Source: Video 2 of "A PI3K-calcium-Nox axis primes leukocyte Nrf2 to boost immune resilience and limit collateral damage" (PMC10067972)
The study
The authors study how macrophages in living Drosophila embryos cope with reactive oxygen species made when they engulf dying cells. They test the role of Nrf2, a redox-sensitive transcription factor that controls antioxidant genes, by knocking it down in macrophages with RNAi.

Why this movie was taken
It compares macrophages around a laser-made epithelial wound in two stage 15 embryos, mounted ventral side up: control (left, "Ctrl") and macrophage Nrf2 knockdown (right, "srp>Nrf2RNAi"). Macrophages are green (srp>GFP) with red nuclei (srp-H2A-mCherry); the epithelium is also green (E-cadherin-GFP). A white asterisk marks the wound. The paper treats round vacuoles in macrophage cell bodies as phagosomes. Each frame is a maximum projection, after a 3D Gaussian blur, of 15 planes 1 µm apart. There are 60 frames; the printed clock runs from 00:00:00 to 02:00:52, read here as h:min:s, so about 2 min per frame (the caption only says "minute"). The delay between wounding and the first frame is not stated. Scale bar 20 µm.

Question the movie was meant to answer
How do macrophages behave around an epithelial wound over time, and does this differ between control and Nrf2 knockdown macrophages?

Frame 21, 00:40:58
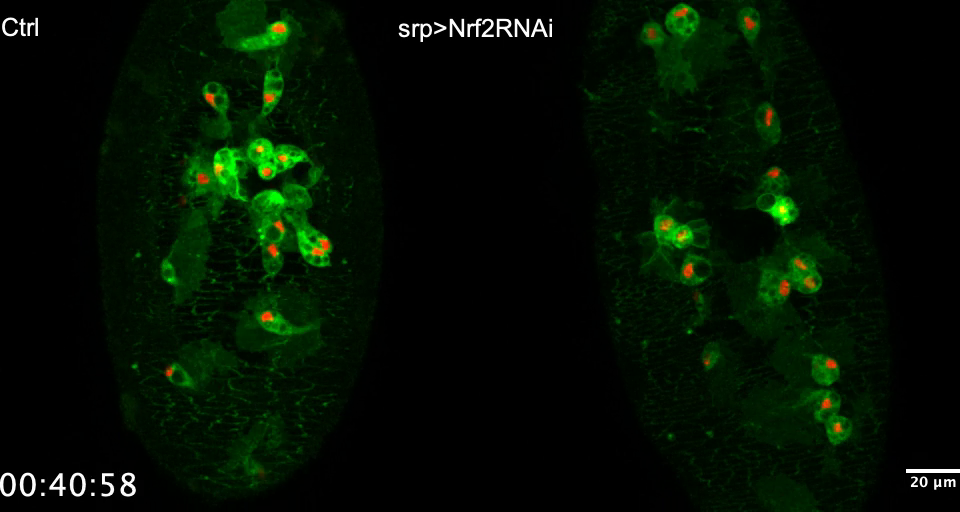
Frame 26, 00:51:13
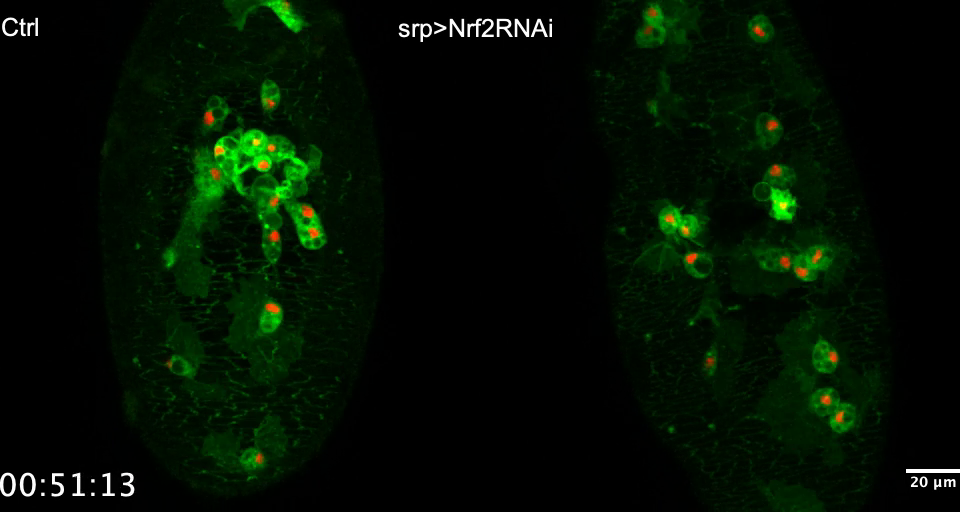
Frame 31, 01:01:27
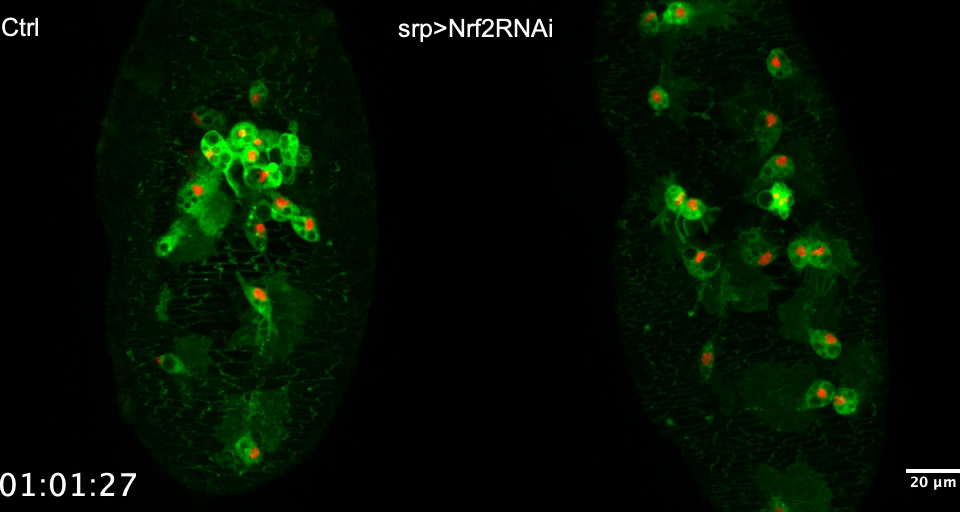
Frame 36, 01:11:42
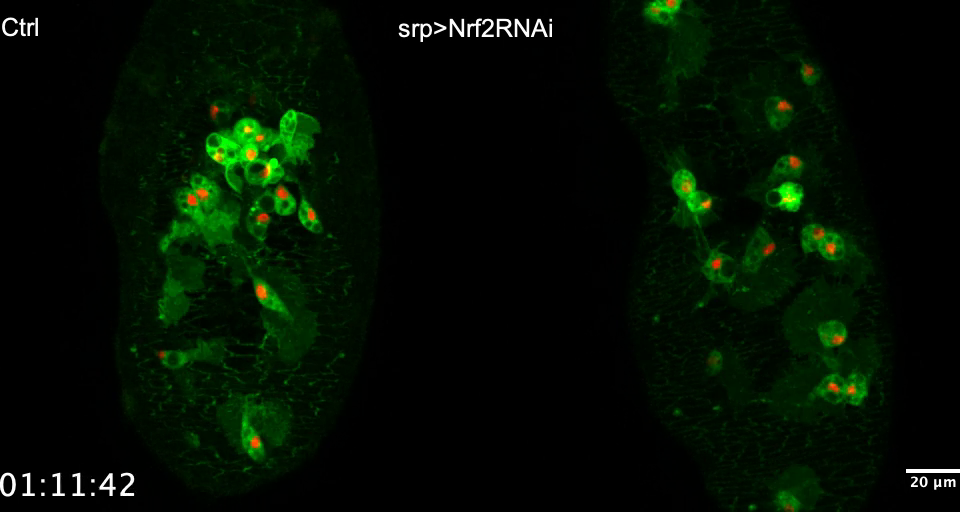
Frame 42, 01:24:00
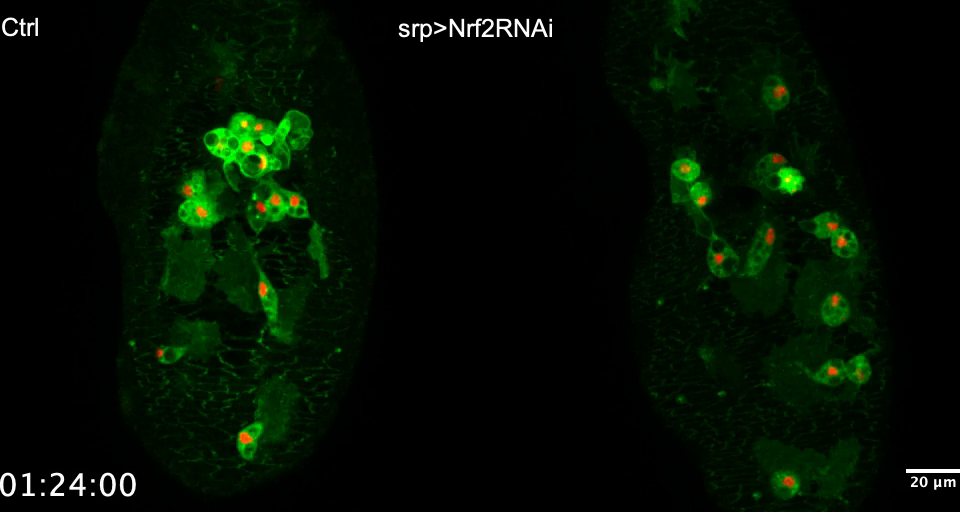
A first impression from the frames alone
A macrophage with a broken nucleus keeps its body, spikes, bright GFP and phagosome for well over an hour. Seen: after a cup closes (by about frame 12), the nucleus breaks up from about 00:34 and stays in pieces to 02:00. The cell body stays whole, spiky and bright, and the ring-like vacuole persists. Known: apoptotic cells usually shrink, bleb and are soon engulfed, and a leaky necrotic cell would lose its GFP. Inference: death may be stalled or incomplete with the membrane intact. Alternatively, the pieces could be engulfed nuclear material or lobes of a distorted nucleus. The authors flag the fragmentation; its long, stable aftermath is not explained by the background.

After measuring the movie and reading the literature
A dead-looking macrophage lingers whole beside a wound
In one fly embryo whose macrophages have reduced Nrf2, one macrophage at a wound nearly stops moving and breaks its nucleus into several pieces, yet its bright body stays whole, with a living macrophage beside it, for at least 86 minutes until the movie ends.

What cannot be tested comes first: there is one such cell in one knockdown embryo, no independent repeat, no control macrophage corpse to time, and no marker for caspase, phosphatidylserine or membrane leakage.

The first reader's observation holds for that cell. It becomes bright and spiky by about frames 9-11 while its nucleus is still a single compact spot. A red speck separates at frame 18, about 00:34. The nucleus then loosens into a few pieces and, after about 01:22, into four to six scattered over 5-8 µm. Clusters of three or more small spots were found only at this cell in the knockdown and never in the control embryo. Two-peaked nuclei are common elsewhere (127 of 640 knockdown detections), so only the later stage is diagnostic. Video 4 shows the same specks, but is the same cell.

For the 86 minutes from frame 18 to 60 the body stays whole and bright, although saturation hides small losses. It moves 1.7 µm net after drift correction; an intact neighbour also moved little over a shorter span. Spikes give way to a lobed outline by eye, which becomes smoother late. Shrinkage is not shown: bright area rises from 53 to 76 µm² and returns to 56, and at a common threshold the body is no smaller than its neighbours. The adjacent ring persists by eye but may belong to the neighbour.

Arrest followed by nuclear condensation and fragmentation is best explained by apoptosis. Retained GFP does not mean death has stalled, because an apoptotic body keeps its membrane until eaten or lysed. A live macrophage overlaps it in frames 41-46 without visibly enclosing it. I therefore favour an uncleared apoptotic corpse, about 68%, over stalled death, about 14%. Enclosure in depth cannot be excluded, and the cause of death and of slow clearance is untested.

The source paper reports the fragmentation as occasional and suggestive of apoptosis, and arrows this cell in Video 4, but the passages read do not discuss its persistence. Its figures show recruitment and speed, not this event, and no general rise in caspase or loss of macrophages. In wild-type embryos apoptotic corpses are taken up in about 5-7 minutes or within 20, while wound-edge necrotic corpses can remain at an hour. What is left as new is one timed example of a dead-looking macrophage persisting. Whether Nrf2 loss slows clearance needs several corpses timed in both genotypes.

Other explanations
1. Stalled or incomplete death in a still-living cell: 14%. For: no measured shrinkage, and shape and pieces keep changing for over an hour. Against: almost no net movement after frame 18; the changes could be blebbing, jostling or embryo twitching. 
2. Corpse already inside the neighbour: 7%. For: overlap in frames 41-46. Against: no dim rim around it in most frames, and GFP stays high; a projection cannot exclude it. 
3. Wound-edge necrosis (ferroptosis-like): 4%. For: such corpses persist at fly wounds, and the area rose early. Against: GFP is kept. 
4. Specks are eaten nuclear debris in a living cell: 4%. Against: the single nucleus itself yields the pieces, no separate intact nucleus remains, and summed red is level. 
5. One lobed nucleus in projection: 3%. Against: usually 3 or more disconnected components in frames 41-56, up to 8 µm apart. 
6. Display artefact: excluded for the nucleus (two encodings), but green saturation hides small losses. 
Separately, the ring may not be this cell's own phagosome: its rim is as dim as the neighbour and was at first joined to a dim arm along the wound edge.

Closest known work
Nearest: PMC10067972 (source; opened) shows this same cell and calls it apoptotic. Left as new: only the measured 86 min persistence and no visible engulfment, in one cell. 
PMC11392819 (2024; opened, passages): wild-type embryo macrophages clear developmental apoptotic corpses within 20 min but rarely internalise whole ferroptosis-like wound-edge corpses within 1 h. Same: long-uncleared corpse at a laser wound. Differs: epithelial, swollen, necrotic corpses. 
PMC7612538 (opened): apoptotic corpse recruitment and uptake take about 5-7 min; heavily loaded macrophages engulf wound debris poorly. Differs: no macrophage death described in the text read. 
PMC6516643 (2019; opened, passages): simu mutants leave apoptotic cells unengulfed; no macrophages with apoptotic morphology in 16 movies. Differs: corpses are not macrophages. 
PMC7428013 (2020; opened, keyword hits only in its reference list): its abstract reports overexposure of macrophages to apoptosis. 
PMC9205596 (abstract only): live testis germ cells engulfed before DNA fragmentation, the opposite order.

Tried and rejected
Area from the first script used a wrong scale (21 px of lettering taken as the bar); corrected to 54 px in a check. The first drift and neighbour script failed, rerun as a check. Ring fits after frame 48 missed the ring. The earlier claim that the body is smaller than live neighbours compared different thresholds and is withdrawn: at one threshold it is 82 against 56-123 µm². Two-peak nuclei as a sign of fragmentation rejected: 20% of other knockdown detections have them. High GFP as a sign of death rejected: another bright round macrophage at frame 1 keeps one nucleus, spreads and walks away by frame 12. Fragmented control nuclei searched for and not found, but the crowded control cluster could hide one. Searches found no paper timing a dead macrophage in the fly embryo; the index is limited.

